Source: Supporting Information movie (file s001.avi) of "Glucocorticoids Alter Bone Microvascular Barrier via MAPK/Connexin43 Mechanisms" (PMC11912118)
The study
The authors build a microfluidic device in which a perfusable channel, cast around a 250 µm needle and seeded with human umbilical vein endothelial cells, runs through a collagen I/fibrin matrix that can hold human osteoblasts. They use it to test how glucocorticoids, osteoblasts and cell-cell junction proteins affect the endothelial barrier.

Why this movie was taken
It appears to be an example of the permeability assay. Red is taken to be 70 kDa Texas Red dextran, added to the perfusion medium at 12.5 µg/mL and imaged live on a confocal microscope at 10×. In some experiments endothelial cells also carry red mApple; whether they do here is not stated. Single panel, 32 frames; no clock, scale bar or label is visible in the frames supplied, and the frame interval is not given. Which cells and treatment (control, drug or altered osteoblasts) are shown is not stated.

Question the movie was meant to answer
How is the dextran signal distributed inside and outside the channel over time?

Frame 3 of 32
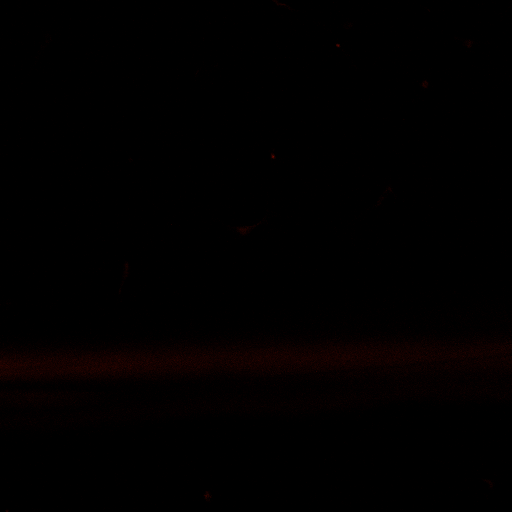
The system is a model microvessel: a perfused channel that endothelial cells should line, running through a collagen I/fibrin matrix. Endothelial cells normally join through VE-cadherin adherens junctions and tight junctions, which restrict the passage of large solutes between cells. A 70 kDa dextran, about the size of albumin, should therefore stay mostly in the lumen if the lining is intact. Where junctions open or cells are missing, it enters the gel by diffusion and by any pressure-driven flow. The assay probes how quickly that happens.

Here the dextran seems to be just arriving. It runs along the channel as one stronger stream and fainter parallel strands with darker fluid between them, as expected if tracer enters in laminar flow and has not yet spread across the lumen. The matrix on both sides is nearly dark, so there is little leakage yet; the faint haze beside the stronger stream could be early escape or out-of-focus lumen signal.

Scattered spindle-shaped, branched and rounded bodies already glow in the gel, far from the tracer. They are probably matrix-embedded cells, perhaps osteoblasts, seen by autofluorescence or a label such as mApple, rather than by dextran that leaked out. The endothelial lining itself is not resolved.

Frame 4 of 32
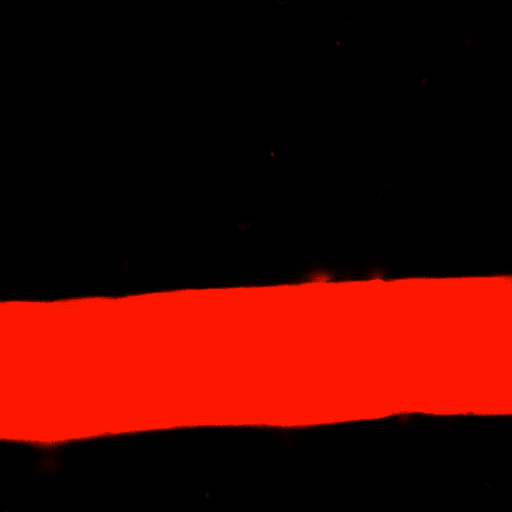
Dextran has now filled the whole lumen, and the wall is holding most of it back. Within one frame interval the separate streams gave way to a full channel with a sharp edge, while nearly all the surrounding gel stays dark. A bare collagen/fibrin wall would probably let 70 kDa dextran seep in along its whole length, so this sharp edge suggests a largely continuous endothelium. The lumen signal is saturated, so its concentration cannot be read.

The barrier fails at a few spots: two small plumes fan into the gel from one wall, and fainter patches lie beside the other. Such point sources fit local gaps, such as open junctions or missing cells, better than uniform transcytosis. Focal leaks of this kind have been reported in other microvessels made from umbilical vein endothelium (PMC5819713).

Filling also pushes on the soft matrix. Embedded cells on one side jump away from the channel by about 2% of its width, and one on the other side moves the opposite way, so the vessel has probably been distended by a rise in pressure. Several embedded cells dim slightly at the same step, probably by leaving focus, and none gains signal from dextran.

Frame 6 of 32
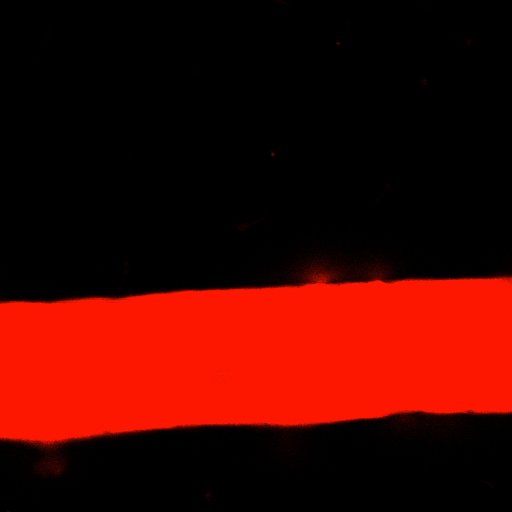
Dextran from the breaches is spreading into the gel, but the initial burst of entry is already slowing. The two plumes on one wall reach further and their halos begin to meet. Their combined signal roughly doubled one frame after filling, then rose only about a tenth by now. The weaker plume has begun to dim at the wall, while the stronger is still brightening there. A static pocket of lumen would not spread this way, so local gaps in the lining remain the better reading.

On the opposite wall, faint patches also broaden. One separate patch brightens steadily but stays compact, with a dimmer link to the lumen. Dextran may be reaching it from a leak above or below the focal plane, or filling a small cavity there.

The channel narrows by about 1% from its width at filling, and the embedded cells begin to move back toward it. The vessel is therefore probably relaxing from a brief distension, which would lower pressure-driven flow through the gaps just as entry slows. No clear new breach opens. Diffusion and flow still cannot be separated without a time scale.

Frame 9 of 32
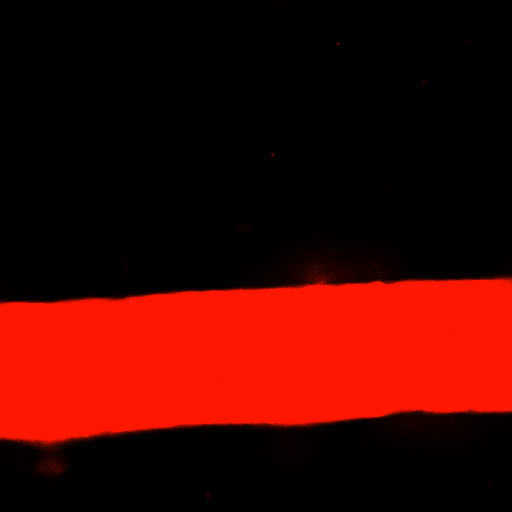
At the two plumes, dextran is now spreading outward faster than the breaches replace it. The plumes merge into a broad, faint halo reaching further into the gel, while their cores dim; the weaker one nearly loses its distinct peak at the wall, and the stronger keeps a small bright root. Their combined signal in this plane is almost unchanged, so escaped tracer is mainly being redistributed and influx there has dropped. On the opposite wall one patch fades at its root as it broadens, but the larger one holds its brightness and extends.

The drop in influx comes as the channel narrows slightly further and embedded cells move back toward it. A pressure surge at filling that is now relaxing would explain both, although cells partly closing the gaps is also possible.

Elsewhere, a very faint haze has begun to build beside stretches of wall that showed no plume. It is uneven and strongest next to the wall, so dextran is also crossing there, through the lining itself, many small gaps or breaches outside the focal plane. The compact patch stays put and has largely stopped brightening.

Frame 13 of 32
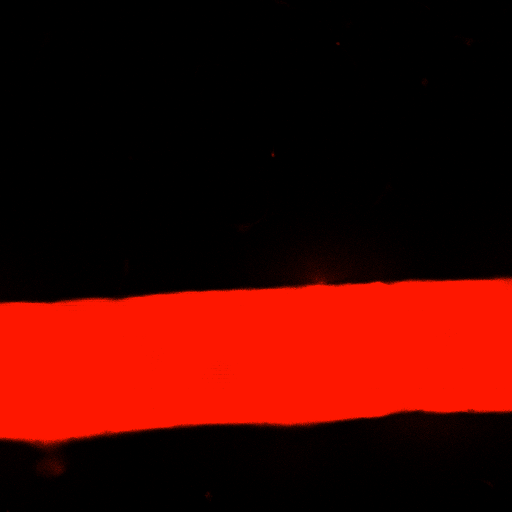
Dextran keeps accumulating in the gel even though the early plumes are fading. The merged halo grows paler near the wall while its outer edge advances, and a small, dimmer peak remains at the main breach. Diffusion should soon flatten so narrow a peak in open gel, so it probably marks reduced but continuing entry through a gap, though dextran held in a small pocket could look similar.

The faint haze beside the rest of the wall has strengthened and moved outward on both sides of the vessel, reaching roughly a third of a channel width even beside quiet stretches. It falls off smoothly from the wall, as expected when tracer crosses and then diffuses. The lining therefore restricts dextran without excluding it. On the opposite wall the smaller patch is blending into this haze, while the larger is still distinct.

The channel has almost stopped narrowing. The compact patch holds its shape and most of its brightness as its neighbours disperse, which favours a confined cavity over a free plume. The wall outline stays sharp with no new focal breach.

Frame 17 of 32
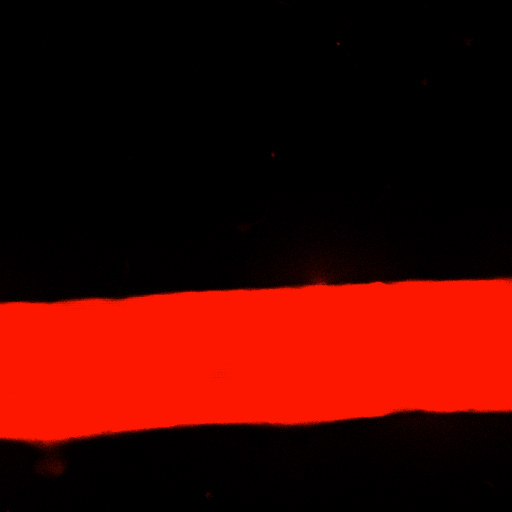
The main breach has reached a local balance, but the tissue around the vessel has not: dextran keeps building up in the gel. The small peak at the breach stays about as bright over these frames, so entry there roughly matches dispersal next to the opening, while its halo still extends outward. A weak point source in a three-dimensional gel should give this profile, steep at the opening and shallow further out, although a small dextran-filled pocket at the wall is still possible.

Beside the rest of the wall the haze rises by about as much as over the previous four frames, and its front now lies about half a channel width out along quiet stretches. A steady rise is what a fairly constant flux across a lining with unchanging leakiness should produce. The gel far from the vessel stays at background while the front advances, so lumen glare or a general gain in brightness cannot explain it.

The compact patch keeps its shape and dim link to the lumen edge, so it may be a cavity still connected to the channel. The wall stays sharp and no new focal breach appears.

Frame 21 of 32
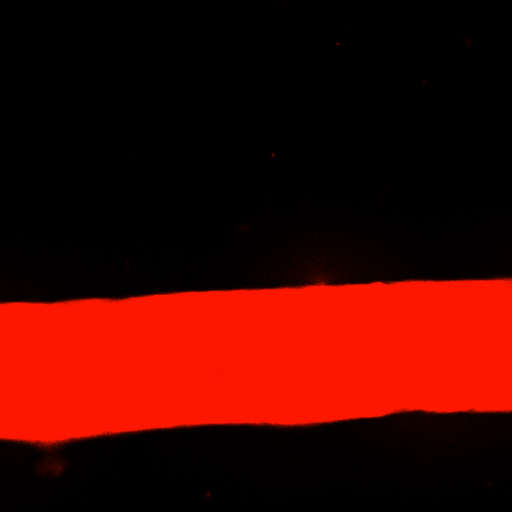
Dextran continues to cross into the gel at an almost unchanged rate, while the main breach stays locally balanced. The peak at that breach is nearly constant, its halo spreads a little further, and the wall outline stays fixed with no new plume. The haze beside the remaining wall brightens again by a similar step and reaches further on both sides. The endothelium therefore shows neither a sudden loss of junctions nor sealing, but a slow, persistent leak.

The haze is uneven, stronger toward both ends of the visible vessel than along the quiet stretch between them. Breaches above, below or beyond the field probably add to whatever passes through the lining here, and the two cannot be separated in one plane.

The compact patch keeps its shape and its dim link to the lumen, still consistent with a dextran-filled cavity. Some gel-embedded cells are clearly fainter, notably the branched one between the main breach and the open gel, while one far from the vessel is brighter. Such opposite changes fit a slow focus shift, perhaps with bleaching, rather than uptake of leaked tracer.

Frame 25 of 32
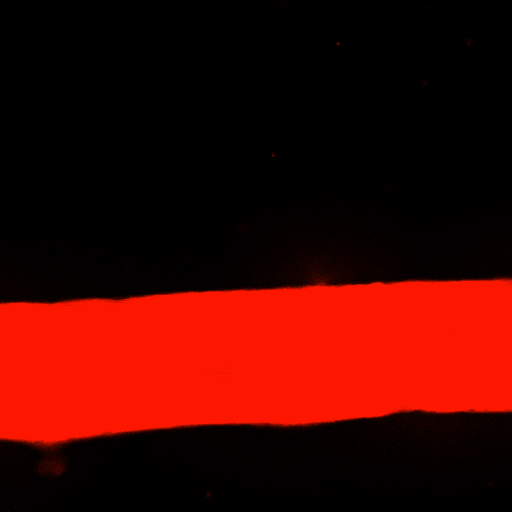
The leak goes on at the same pace: the haze in the gel is again brighter and broader, while the main breach keeps the same small peak. The wall outline is fixed and no new plume appears, so dextran is accumulating without any visible change in the barrier. Its front now lies about three quarters of a channel width from the wall, even beside stretches that never showed a plume.

The steady peak bears on why influx fell earlier. Endothelial cells progressively closing the gap should make the peak keep shrinking, whereas a pressure surge that relaxed to a lower, steady driving force should leave a constant residual leak. The early distension and recoil of the vessel point the same way. The surge is therefore favoured, though closure that stalled or a dextran-filled pocket at the wall would look similar.

The compact patch and its dim link to the lumen keep their form. The branched cell near the main breach keeps its body and process but continues to fade, with no sign that it moves or takes up tracer.

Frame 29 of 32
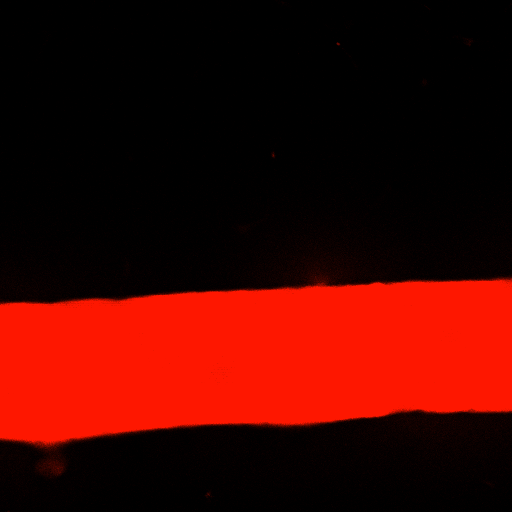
Dextran keeps filling the gel around the vessel, again at a similar rate, while the main breach shows the same small peak. The halo at the breach is slightly brighter away from the wall, and the haze on both sides extends further, about as far as the channel is wide near the ends of the visible vessel. There is no sign that the gap is closing or widening, and the sharp wall shows that the lining still keeps a steep drop in dextran from lumen to gel.

The compact patch has brightened by about a quarter since the middle of the movie without spreading, more than the gel beside it. Slow filling of a cavity connected to the channel would do this, but a focus shift could contribute.

The embedded cells change in opposite directions. The branched one near the breach keeps fading, while one far from the vessel, where the gel is still dark, has brightened. Neither pattern follows the leaked dextran, so they still give no evidence of taking up tracer.

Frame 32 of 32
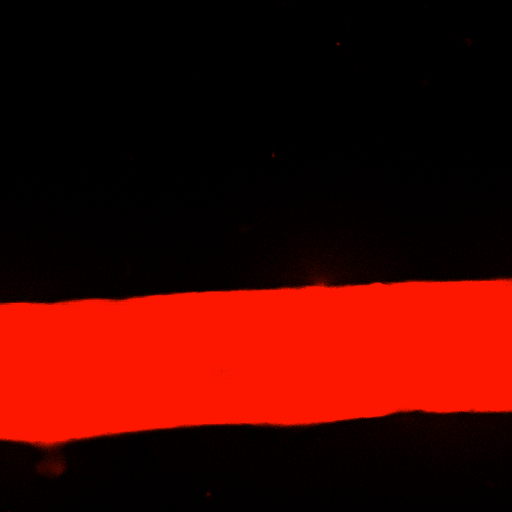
The microvessel ends the movie still leaking slowly: dextran remains concentrated in the lumen and the main breach keeps its small peak, but the haze in the gel is brighter and wider than ever and has not levelled off. The compact patch has brightened a little more, and the wall outline is unchanged.

Over the whole movie, tracer filled and slightly distended the channel, then escaped in a brief burst at a few discrete sites, which spread and faded as the vessel recoiled. Beneath that burst, a second, slower component built up along the rest of the vessel at a nearly constant rate, until the total signal in the gel on the main-breach side was about twice that at frame 9. That pattern fits a largely continuous lining with local defects and a small, steady permeability, although leaks outside this plane probably contribute. A pressure surge during filling remains the preferred guess for the burst; partial gap closure would also fit.

Neither junctions nor cells of the lining were seen directly, and the saturated lumen hides any change in dextran supply, so the movie cannot assign this behaviour to a junction protein, drug or osteoblast effect.

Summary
The model vessel is a channel through collagen/fibrin whose endothelial lining should keep 70 kDa dextran in the lumen; where junctions open or cells are missing, tracer can enter the porous gel. At frame 3, dextran was arriving as separate streams. By frame 4 it filled the lumen, and embedded cells were pushed away from the channel by about 2% of its width, so filling probably raised the pressure. The sharp wall suggested a largely continuous barrier, although the lining cells were never resolved. Dextran escaped in a burst at a few discrete sites; the two plumes on one wall doubled in signal by frame 5, then nearly stopped gaining as the channel narrowed again by about 3% by frame 13. The plumes merged, spread and faded at the wall, leaving a small, steady peak at the main breach from about frame 13. Meanwhile a faint haze built up along the rest of the wall from about frame 6 and rose at a nearly constant rate to the end. A relaxing pressure surge could explain the early burst, but partial gap closure is also possible. The frame interval is unknown, so no absolute rates can be given.

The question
The movie answers this in outline. Inside the channel, dextran goes from streams (frame 3) to a full lumen (frame 4) and stays there to frame 32; saturation hides its concentration and any later change in supply. Outside, there are two components. The first is focal: plumes and patches at a few wall sites, brightest near the wall around frames 5–7, then broader and fainter there, with a peak persisting at one breach. The second is widespread but uneven: a haze that is strongest at the wall and reaches about a fifth of a channel width at frame 9, half at frame 17 and more than four fifths at frame 32 beside stretches without plumes. Total gel signal on the main-breach side about doubles between frames 9 and 32 and has not levelled off. Dextran is thus still accumulating when the movie ends. The haze may cross the lining itself or come from breaches outside the focal plane. A permeability value cannot be obtained from these frames, and the treatment and the cells present are unknown.

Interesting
The early burst coincided with a small distension and recoil of the vessel. Embedded cells moved outward as the lumen filled and partly returned as the plumes stopped gaining. Confidence is high for the movement and moderate for pressure as its cause. Recording inlet pressure while filling at different speeds would test it. Focal leaks are also known from other microvessels made with umbilical vein endothelium (PMC5819713).

Neighbouring leaks had different fates. The weaker plume nearly lost its peak at the wall by frame 9, while the stronger kept a small one to the end. One defect may have sealed or simply passed too little dextran to see. Confidence is moderate for the difference and low for the cause. Imaging VE-cadherin and nuclei during perfusion at controlled pressure would test it.

A compact, rounded patch brightened early, kept its shape with a dim link to the lumen, and brightened again late by about a third. It may be a side cavity in the gel or an early endothelial sprout with a lumen. Confidence is moderate for confinement and low for identity. A z-stack with endothelial staining, followed by tracer washout, would help.

Gel-embedded bodies glowed before dextran filled the lumen. Later several faded and one far from the leak brightened, which fits focus shift and bleaching better than tracer uptake. They are probably cells with autofluorescence or a label; another movie of the study shows branched cells around such a vessel. Confidence is moderate. Imaging without dextran, then staining for osteoblast and endothelial markers, would identify them.

